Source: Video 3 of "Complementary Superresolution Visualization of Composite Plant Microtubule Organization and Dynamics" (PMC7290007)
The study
The authors use several superresolution light microscopy methods to image MAP65-2, a protein that crosslinks neighbouring microtubules into bundles, in living Arabidopsis thaliana hypocotyl epidermal cells, alone or together with labelled tubulin.

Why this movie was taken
It is the full-frame TIRF-SIM recording (total internal reflection structured illumination, 100×/1.49 NA objective), used to follow MAP65-2 at the cell cortex. A hypocotyl epidermal cell of a 3-4-day-old seedling stably expresses eGFP-MAP65-2 under the native MAP65-2 promoter in the wild-type Col-0 background; no treatment is described. There is one panel and one channel, shown in an orange-yellow false colour: brighter means more eGFP-MAP65-2 signal. Tubulin itself is not labelled. The printed clock runs from 0 to 1170 s over 391 frames, about 3 s per frame; the paper's text gives shorter intervals (0.1-0.75 s) for TIRF-SIM, so the exact frame interval is uncertain. Scale bar 5 µm.

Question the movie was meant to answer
How does the eGFP-MAP65-2 signal at the cell cortex behave over time, in position, length and brightness?

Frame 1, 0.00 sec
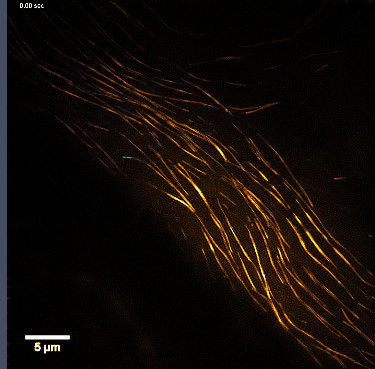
This cell's outer cortex carries a layer of microtubules attached to the inside of the plasma membrane. In plant cells generally, these microtubules grow and shrink mainly at their plus ends, lose subunits slowly at their minus ends, and form bundles when they meet at shallow angles or when new ones grow alongside old ones. MAP65 proteins act as dimers that bridge neighbouring, mostly antiparallel microtubules, and individual molecules exchange rapidly. The array guides cellulose synthase and so helps set how the wall resists expansion. The recording asks whether eGFP-MAP65-2-marked stretches stay in place, lengthen, shorten or change brightness. Because tubulin is unlabelled, microtubules with little MAP65-2 go unseen, and an end of signal need not be a microtubule end.

At the start, MAP65-2 decorates a well-aligned array of gently curved, nearly parallel tracks, many of them several micrometres long. Labelling is uneven: short, very bright stretches lie within dimmer tracks, probably where more microtubules overlap or more crosslinker is bound. Some tracks converge into forks, as expected where microtubules join a bundle. Only sparse, faint segments lie beside the main array, although cortex curving out of the shallow TIRF field would also look empty. One frame cannot show which stretches are stable.

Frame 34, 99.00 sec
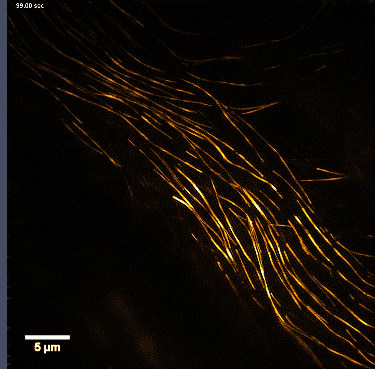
Over these 99 seconds the array keeps its overall direction while individual MAP65-2-marked stretches lengthen, shorten, join or vanish, so a stable pattern is built from parts that turn over. The clearest case is the isolated segment beside the array, which runs through a full cycle. Its array-facing end advances about 1.5 µm by 18 s, withdraws a similar distance between about 24 and 36 s, near 9 µm per minute, then advances about 4 µm by 99 s, near 4 µm per minute. Its far end stays put. Slow advance and faster loss at one end fit a plus end growing, undergoing catastrophe and being rescued, with MAP65-2 following. From about 24 s a second arm diverges from it at a shallow angle, lengthens until about 57 s, then holds; branched nucleation is possible, but so is a neighbour that newly acquired crosslinker.

Within the array, MAP65-2 fills a gap in an outer track, and a steep crosswise segment appears late between neighbouring tracks. Along the opposite margin, a long track is reduced to fragments, through depolymerization, MAP65-2 loss or withdrawal from the TIRF field. Several bright stretches and a bright fork persist, suggesting longer-lived bundles. The diffuse haze fades early, so small brightness differences are unreliable.

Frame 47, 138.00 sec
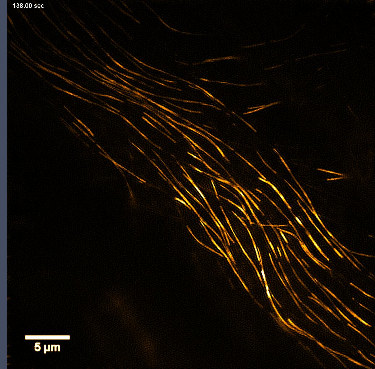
The array keeps its direction while its members grow and shrink, and this interval adds a rapid retreat. The lower arm of the isolated segment holds until about 120 s, then the end that had advanced toward the array withdraws roughly 3 µm in about 18 s, near 10 µm per minute. That fits a plus end switching from slow growth to fast depolymerization, although rapid MAP65-2 release would look similar; the other arm barely changes.

Along the fragmented margin, a short segment extends several micrometres and joins a neighbouring track, so MAP65-2 again marks a nearly continuous edge there. This probably reflects regrowth with crosslinker following. An outer track on the opposite side develops a gap.

The steep crosswise segment lengthens by about 2 µm without turning into the array's direction, so not every encounter ends in alignment. The brightest narrow stretch lower in the array persists, whereas another bright stretch above it dims as its neighbours rearrange, perhaps through loss of overlap.

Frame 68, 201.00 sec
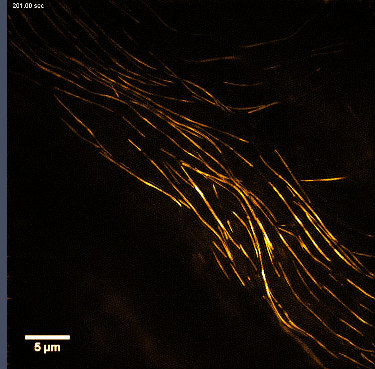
Members of the array keep switching between shrinkage and growth, and the isolated pair now shows both. Its upper arm, stable earlier, withdraws almost to the junction by about 168 s. The lower arm then re-extends roughly 3.5 µm toward the array in 33 s, about 6 µm per minute. This fits rescue, or a new microtubule growing along the remnant, with MAP65-2 binding soon after assembly.

Along the fragmented margin, MAP65-2 fills gaps while a bright end advances about 4 µm and meets the array edge by 192 s, restoring a long track. Just beyond, the curved edge track breaks up and disappears. On the opposite side, a short neighbouring fork links to an outer track by 168 s.

The crosswise segment shrinks to a stub without realigning, so here the discordant segment is lost, not reoriented. Nearby, a long bright bundle consolidates, probably through greater overlap, while the persistent lower bright stretch remains but shortens.

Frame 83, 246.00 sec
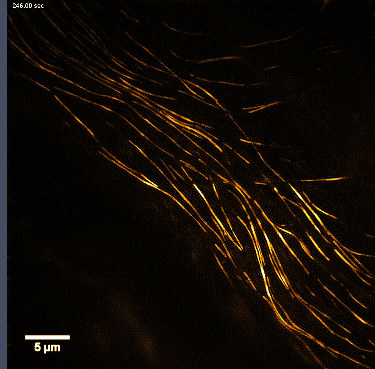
Tracks along the array's edges are rebuilt while parts of neighbouring tracks are lost, so orientation again outlives individual members. On the side facing the isolated segment, the lower edge track sends out a thin strand whose tip advances steadily toward the upper track, about 6 µm in 45 s, closing the gap by 246 s. It passes over a crosswise segment without stopping. A steady tip near 8–9 µm per minute fits plus-end growth, close to the roughly 7 µm per minute measured in wild-type cotyledon cells (PMC5443160), and argues against crosslinker simply filling in along an existing microtubule. The isolated segment meanwhile keeps its length, so it pauses after its regrowth.

Nearby, one track's upper end withdraws, while a curved branch leaves the bright edge bundle and lengthens until about 240 s, then slows. A faint crosswise segment advances at one end as its other end disappears, as treadmilling would produce, but tubulin would be needed to confirm it.

Within the array, the consolidated bundle thins and breaks up near its upper fork, so that gain was temporary. Below, a bright junction resolves into extending parallel tracks, whereas the persistent lower bright stretch survives.

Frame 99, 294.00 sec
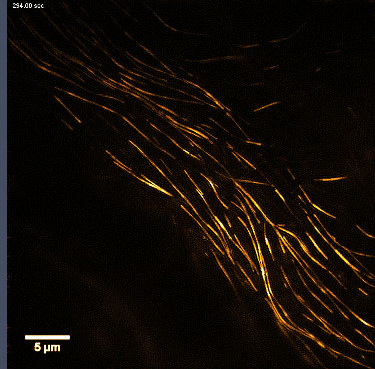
The array's edges come apart again while its interior adds tracks, so the earlier repair was temporary. On the side facing the isolated segment, the closed gap reopens to roughly 8 µm by 270 s and the bright bundle below it thins and fragments. This fits catastrophe, severing followed by depolymerization, or MAP65-2 release. The upper track then regains about 2 µm. The opposite edge opens a gap too. The isolated segment holds until about 285 s, then its array-facing end withdraws about 2 µm in under 10 s, at least 13 µm per minute, as in catastrophe after a long pause.

Bundles differ in persistence. A bright multi-strand bundle breaks into remnants between about 270 and 285 s, while the persistent bright stretch beside it survives, probably on longer-lived overlap. MAP65-2-marked tracks meanwhile lengthen beyond the neighbouring fork, mostly along the array's direction, as expected if microtubules grow along existing ones.

A new crosswise segment appears by about 270 s and reaches 5–6 µm without realigning, so discordant members still arise.

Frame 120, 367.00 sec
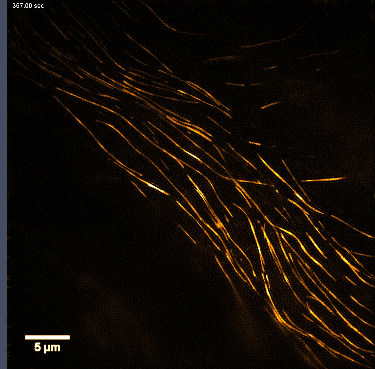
The array regrows along both edges while turnover continues elsewhere. On the edge facing the isolated segment, MAP65-2 on the lower track advances about 2 µm in 42 s, near 3 µm per minute, and joins a fragment ahead by 348 s. A new bright track forms behind it, but the upper track loses about 3 µm, so the gap shifts more than it heals. The opposite edge's gap closes by 357 s. Beside it, an interior track extends about 4 µm the other way, so ends advance in both directions. If they are growing plus ends, polarity is mixed, suiting antiparallel crosslinking.

The isolated segment shortens slightly, then its array-facing end advances about 2.4 µm between 306 and 342 s, near 4 µm per minute, while its far end stays nearly fixed, consistent with one dynamic end and one stable or anchored end.

The newer crosswise segment persists without realigning. The long-lived lower bright bundle thins and partly separates, probably through lost overlap, leaving short bright stretches.

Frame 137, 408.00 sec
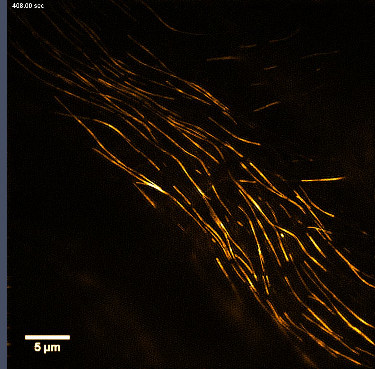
Single members run through full growth and loss cycles while the array keeps its direction. The clearest is a fragment just outside the edge away from the isolated segment. Its lower end advances about 2.3 µm by 384 s, near 5 µm per minute, then withdraws almost 4 µm by 399 s, near 15 µm per minute, while its upper end barely moves until the withdrawal. That fits plus-end growth followed by catastrophe, although MAP65-2 release could contribute.

The neighbouring edge bundle closes a small gap by 384 s, and its bright stretch becomes a fork, probably where overlaps converge. Across the array, a short segment extends inward and joins an interior track, whereas the edge track farther along breaks up.

The crosswise segment shrinks to about 2 µm without realigning, again favouring removal over reorientation. The formerly persistent lower bundle fragments further, while another interior stretch brightens. The isolated segment hardly changes, so turnover is not synchronous.

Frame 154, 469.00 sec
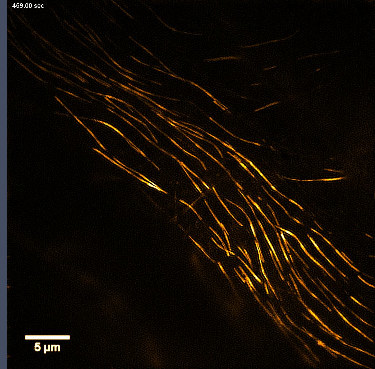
The array's interior keeps consolidating while its edge away from the isolated segment comes apart. There the growth-and-loss fragment regrows to about 2.5 µm by 420 s, then is almost gone by 432 s, repeating its cycle. The edge track just beyond the bright fork opens a gap that reaches about 5 µm. The multi-strand bundle below thins to short pieces, through depolymerization or MAP65-2 release.

A faint crosswise line, about 5 µm long, appears in this region by 432 s and persists without turning. Its dimness suggests a microtubule with little overlap to hold MAP65-2. The older crosswise segment meanwhile shrinks away, again without realigning.

Inside the array, a bright spot lengthens into a stretch of roughly 3 µm and forms a fork with its neighbour, through growth along a bundle or branched nucleation. The edge track facing the isolated segment becomes more continuous.

The isolated segment's array-facing end gains about 2.6 µm after 441 s, initially as dim, broken signal. At near 9 µm per minute, crosslinker loading onto an existing microtubule may contribute. A short second arm reappears near its far end.

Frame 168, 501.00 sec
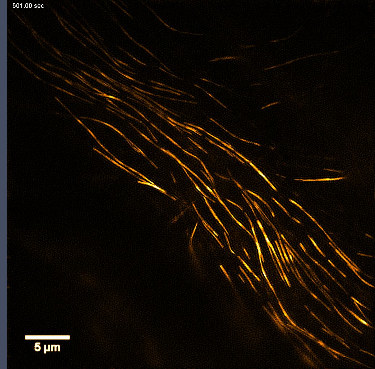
Growth continues at the sparse margin while joins made within the array prove temporary. Beyond the array's edge, on the isolated segment's side, a faint segment advances about 3.7 µm toward the array with its far end fixed, near 5 µm per minute, consistent with plus-end growth, and reaches a short stationary stretch ahead of it. Its neighbour fades to fragments.

The facing edge becomes continuous by 480 s, then reopens a gap of about 2 µm by 501 s. The isolated segment loses a similar length between 495 and 501 s, leaving a faint remnant beyond the break; severing or local MAP65-2 release may explain this better than shrinkage from the end alone.

Inside, the recent fork comes apart into short parallel stretches and its curved arm withdraws, while a neighbouring bright track lengthens to meet the lower edge, probably along existing microtubules.

On the opposite edge, MAP65-2 bridges the gap beyond the bright fork by about 486 s, but the bridge is broken again by 501 s. The lower fragment disappears and an interior track extends, partly replacing it. The faint crosswise line shortens without turning, yet a new curved segment appears by about 486 s, bending away from the array.

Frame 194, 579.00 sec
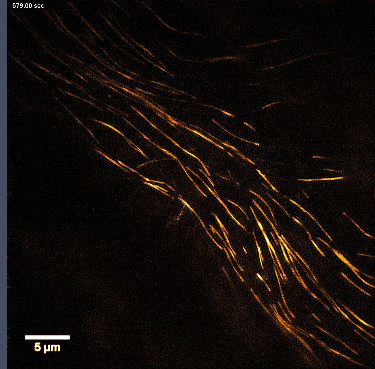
The array repairs one edge while its long interior track breaks, so continuity shifts between members. On the edge away from the isolated segment, the outward-bending segment vanishes by 528 s. Short MAP65-2-marked pieces then fill in beyond the bright fork and join into a nearly continuous track by 567 s, through regrowth or crosslinker loading.

Inside, a long bright track loses its lower half between about 513 and 540 s, leaving a stretch and an isolated spot by 579 s. This fits depolymerization down to regions held by overlap, though MAP65-2 release could contribute. A neighbouring strand extends roughly 3–4 µm alongside the lost portion, partly replacing it.

Outside the facing edge, a new track grows from a short segment along the array's direction, its tip advancing about 3 µm between 540 and 579 s, near 5 µm per minute, as a plus end would.

At the sparse margin, another faint segment lengthens about 5 µm toward the array, and its signal now curves into the array's direction. This suggests guided growth along an existing microtubule, but it may have joined a separate one. A new crosswise arc near the fork, about 4 µm long by 579 s, remains discordant. The isolated segment barely changes.

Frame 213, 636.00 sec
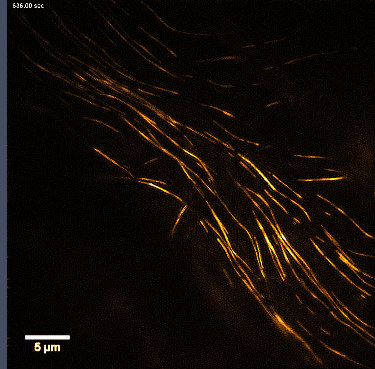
The array loses its edge away from the isolated segment while interior tracks consolidate, so the repair seen at 579 s was short-lived. On that edge, an outer track disappears, and from about 606 s a gap opens below the bright fork, reaching roughly 3 µm. The outward-pointing segment at this site lengthens and stays after the edge track beside it is gone. Branched nucleation followed by severing, which is common in plant cortices, could explain this, but no severing is resolved. The crosswise arc shrinks to a stub without realigning.

Inside, the replacement strand reaches the bright stretch below it by about 600 s, then retreats from its upper end by about 5 µm between 609 and 636 s, near 10 µm per minute, leaving a remnant. Two neighbouring strands form a longer bundle reaching the lower edge. The isolated spots vanish, so they were not lasting anchors.

On the facing edge, the bright stretch lengthens from about 3 to 5.5 µm, probably through added overlap. The new track outside it advances another 3–4 µm by 615 s, near 6 µm per minute, then slows.

The isolated segment's neighbour advances steadily toward the array at about 2 µm per minute. At the sparse margin, the curved connection disappears but its outer segment remains, weakening my guided-growth reading.

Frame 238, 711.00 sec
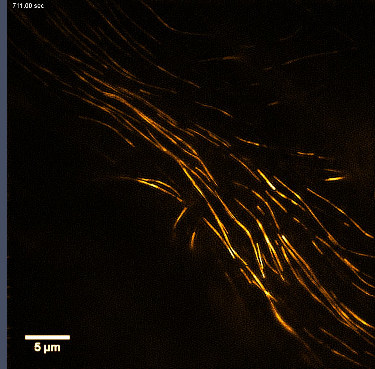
The array keeps its direction while individual members cycle, most clearly at the isolated segment. Its array-facing end withdraws about 3 µm by 672 s, regains nearly 2 µm by 699 s, then shortens again; its far end stays nearly fixed. This fits catastrophe, rescue and another catastrophe, with MAP65-2 following one dynamic end. Its neighbour stops advancing and loses about 3 µm within some 12 s before 672 s, near 15 µm per minute; separate fragments appear in its place by 711 s.

On the opposite edge, the track leading into the bright fork shrinks steadily from the fork side until it vanishes near 705 s, at roughly 6–7 µm per minute. Beyond the fork, a thin track closes the gap by about 663 s but is broken again by 684 s. An adjacent track then fills in through a separate patch ahead of its end, suggesting crosslinker loading or joining of microtubules. Beside the older outward-pointing segment, a second sharpens from haze, perhaps by entering the TIRF field.

The lower edge bundle breaks by 672 s, then MAP65-2 relinks it with bright crossing strands. Inside, a long bundle dims above its bright junction but persists below, so overlap is probably lost locally.

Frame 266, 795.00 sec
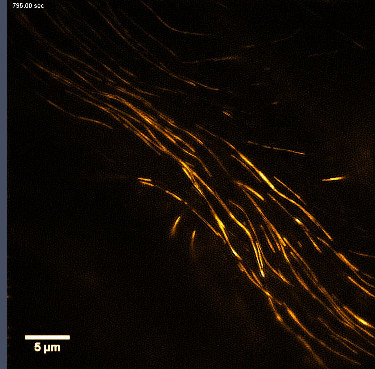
The array bridges the gap on its edge away from the isolated segment while the bright fork beside that gap falls apart, so MAP65-2 continuity shifts between members again. The fork's tip reaches the first outward-pointing segment by about 738 s. From 768 s its upper arm shrinks to a stub and its lower arm breaks up, yet by 795 s a thin track runs from this remnant to the lower edge. New growth or crosslinker loading could make that bridge. Both outward-pointing segments remain without realigning, though the first loses about 2 µm from its array-facing end by 783 s and then regains part of it, so it too has a dynamic end.

On the facing edge, the bright stretch joins tracks above and below into one long bundle. The outermost track beside it is lost from its lower end, about 4–5 µm between 726 and 753 s, near 10 µm per minute, while its upper end holds. That lower end is not the one that grew earlier, so this track may hold microtubules of opposite polarity or may have been severed.

The isolated segment's array-facing end advances about 2 µm by 753 s, withdraws about 2.5 µm by 780 s, then partly recovers. At the sparse margin, two segments join by about 738 s, then one end retreats about 2 µm between 780 and 795 s, as in catastrophe or rapid MAP65-2 release. The lower edge now carries a second, diverging strand, through growth or bundle separation.

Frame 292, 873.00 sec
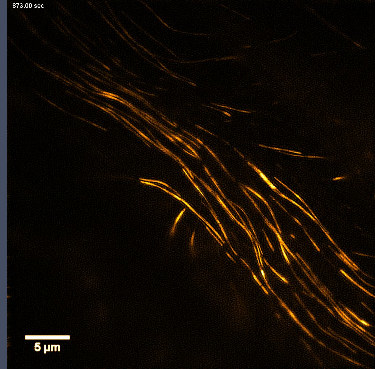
The array turns the thin bridge along its edge away from the isolated segment into a bundle. MAP65-2 fills the breaks by about 834 s, leaving a nearly continuous, visibly two-stranded track about 12 µm long by 873 s. This probably reflects a second microtubule growing along the first, with overlap recruiting crosslinker. The first outward-pointing segment meets this edge by 807 s but keeps its steep angle; its existence before contact argues against fresh branching from this track.

The facing-edge bundle loses signal above its bright stretch, while the short track beside it extends and merges below by 846 s. At the lower edge, the recently diverging strand fades after 846 s, through depolymerization or leaving the TIRF field.

The isolated segment gains nearly 1 µm by 822 s, then loses about 2 µm by 846 s, again from its array-facing end. Its neighbour acquires a second, partly overlapping strand that extends toward the array by 873 s.

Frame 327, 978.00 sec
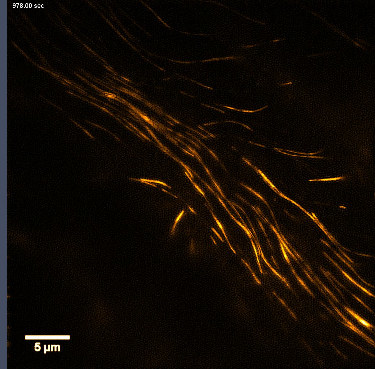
The array dismantles the two-stranded track it had built along the edge away from the isolated segment, so bundling did not secure that edge. The track stays largely continuous until about 942 s, then its middle fails by 960 s. By 978 s a stub and short pieces flank a gap of about 5 µm, holding one small fragment. Depolymerization, perhaps after severing, or MAP65-2 release could do this. The first outward-pointing segment persists at its steep angle, so it does not depend on that track.

The lower edge track fades between about 924 and 960 s as the bright junction above it resolves into separate strands, probably through lost overlap. The bright bundle farther along persists.

On the facing edge, MAP65-2 forms one long track while the neighbouring strand's upper end withdraws about 6 µm, mostly after 942 s, near 7 µm per minute.

The isolated segment's array-facing end regrows about 2.7 µm by 900 s, near 5–6 µm per minute, as a dim line; brighter signal then extends along that line more slowly, probably as a second microtubule adds overlap. The dim tip loses about 1 µm around 950 s and regains it by 975 s. Nearby, a MAP65-2 stretch about 1 µm long appears at about 880 s and stays in place. At the sparse margin, curved segments lengthen without aligning.

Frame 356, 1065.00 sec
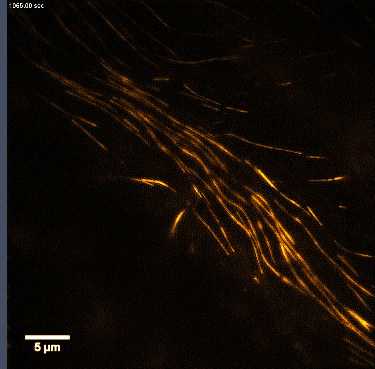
The array repairs its edges, but only some repairs last. On the edge away from the isolated segment, MAP65-2 joins fragments into a long inner track by 993 s, and a thin outer track spans the recent gap by 1035 s. By 1050 s the inner track has lost about 4 µm of its lower part and the outer gap has reopened, through depolymerization or MAP65-2 release. The steep outward-pointing segment persists throughout.

On the facing edge, the upper gap narrows from about 2 µm and closes by 1065 s as the track breaks below its bright stretch. A strand alongside extends past that break, taking over continuity, probably by microtubule growth. The lower edge bundle is also relinked.

The isolated segment keeps its length as a dim line, but the brighter signal lying on it withdraws toward the far end in two steps by about 1023 s, returns partway by 1035 s, then withdraws again by 1065 s. This fits one microtubule cycling alongside a stable one, with MAP65-2 bright only where the two overlap, though crosslinker exchange alone is not excluded. Its neighbour goes from two strands to one, then gains about 2.5 µm in 15 s, fast enough that crosslinker loading may contribute. At the sparse margin, a crosswise arc disappears and another segment loses its curved end, so discordant portions are again removed.

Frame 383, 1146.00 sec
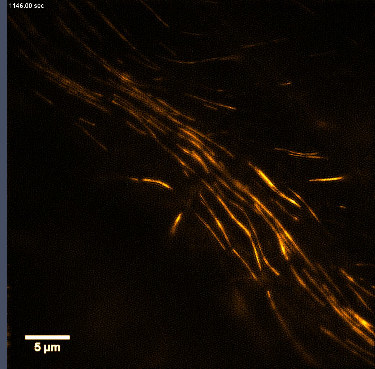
The array loses track length along its facing edge while MAP65-2 gathers on a neighbour. By 1080 s the long track below the bright stretch breaks: its upper stub barely moves, while the lower part's new end retreats about 3 µm, near 12 µm per minute, then more slowly. This suggests severing that exposed a shrinking plus end, but MAP65-2 release remains possible. The bright stretch first detaches below, then becomes a continuous bright bundle of about 7 µm by 1134 s as its upper connection disappears.

The isolated segment keeps its total length while bright signal sweeps along its dim line from the far end toward the array, about 3 µm between 1107 and 1143 s, near 5 µm per minute. A front moving at growth speed fits a second microtubule extending along the first, its overlap recruiting MAP65-2, better than crosslinker rebinding everywhere at once. Its neighbour loses about 5 µm on its array side, leaving two overlapping strands.

On the opposite edge, MAP65-2 fills about 4 µm within 15 s, probably too fast for tip growth alone. A curved segment beside the persistent steep one extends about 2 µm, then withdraws by 1134 s. The lower edge bundle breaks, while a diverging track appears outside it, growing or entering the TIRF field.

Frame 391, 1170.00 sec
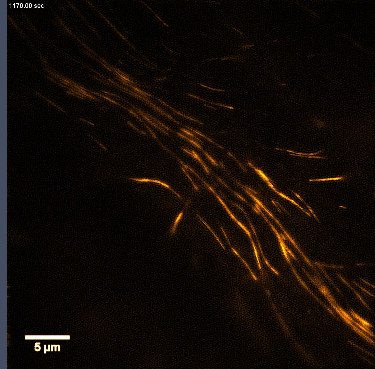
The array ends the recording as it began, keeping its direction while members are exchanged. Inside it, the bright middle of one strand dims from about 1155 s, before its upper part disappears by 1167 s, leaving only a short lower piece. This order suggests that overlap and its MAP65-2 are lost first, followed by the remaining microtubule. The bright track alongside links upward and takes over continuity, while the prong of the interior fork joins a track below.

On the facing edge, the bright bundle's lower half dims as its tip advances nearly 2 µm, about 4–5 µm per minute, so a microtubule can probably lengthen while crosslinker density falls behind its tip. The curved segment beside the steep one regrows about 1.4 µm; the isolated segment holds.

A crosswise segment appears near the lower edge by 1155 s without realigning. At the sparse margin, another loses about 4 µm within roughly 9 s, fast enough that MAP65-2 release may contribute. MAP65-2 thus marks a persistent pattern built from short-lived parts.

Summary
Cortical microtubules under the plasma membrane assemble, shrink and bundle, and MAP65-2 bridges neighbours. Because tubulin is unlabelled, the movie follows crosslinker-marked stretches. The array keeps its overall direction within about 10° from 0 to 1170 s while most of its members are exchanged. Ends that can be followed mostly advance at about 2–9 µm per minute and withdraw at about 7–15, as expected for dynamic microtubule ends, although MAP65-2 binding or release could contribute. Wild-type cotyledon microtubules grow at about 7 and shrink at about 19 µm per minute (PMC5443160), so the printed clock of 3 s per frame is plausible; intervals of 0.75 s or less would make most growth here implausibly fast.

The isolated segment grows, withdraws and regrows by 99 s, withdraws from 120 to 150 s, regrows by about 198 s and cycles again later. Edge tracks close and reopen repeatedly: a gap of about 6 µm closes by 246 s and reopens by 270 s, and a two-stranded edge bundle present at 873 s fails by 960 s. A bright lower stretch lasts about 300 s before thinning. In vitro, MAP65-1 and MAP65-4 limit how far bundles depolymerize and prolong growth (PMC3578873), so MAP65-2 bundling may slow loss here without preventing it. Most crosswise segments shrink away without realigning. By the end, fewer tracks remain visible, through net loss, bleaching or withdrawal from the TIRF field.

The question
The movie answers this partly. In position, tracks mostly stay in place as their ends move, and the array's direction persists (0, 294, 501, 873 and 1170 s). In length, the signal changes clearly: the isolated segment measures roughly 1, 3, 5.7, 1.3 and 4 µm in those frames. In brightness, stretches brighten and dim locally; on the isolated segment, bright signal retreats and advances along a dim line of constant length (about 985–1145 s). Brightness cannot be compared across the whole movie: the mean stays within about 3% from start to end while background rises and track contrast falls, so the frames were probably normalized after bleaching. Without labelled tubulin, the movie cannot separate microtubule dynamics from MAP65-2 binding, and all rates depend on the clock.

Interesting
1. The isolated segment's far end stays nearly fixed from 0 to 1170 s while its other end cycles. This could mean a capped or anchored minus end, a stable seed that is repeatedly regrown, or a microtubule that dives out of the TIRF field there, since the signal fades into haze at that end. I am confident of the behaviour and unsure of the cause. Imaging tubulin with EB1 and a γ-tubulin complex marker, with z-sections, would test it.

2. A steep outward-pointing segment, clear from about 580 s, outlasts the adjacent edge tracks and keeps its angle through 1170 s, unlike most discordant segments, although its array-facing end shortens and recovers around 783 s. It may be a protected bundle, perhaps near the cell's curved side. I am confident that it persists and unsure why. Two-colour imaging with z-sections, and comparison with katanin mutants, would help.

3. On the isolated segment, a bright front sweeps about 3 µm along a dim line between 1107 and 1143 s, near 5 µm per minute. MAP65-2 brightness may therefore report a second microtubule growing along a stable one. Elsewhere signal fills about 4 µm within 15 s, which tip growth alone would hardly explain, so crosslinker loading probably also occurs. My confidence is moderate for the first and low to moderate for the second. Simultaneous tubulin imaging and FRAP of MAP65-2 would test both.

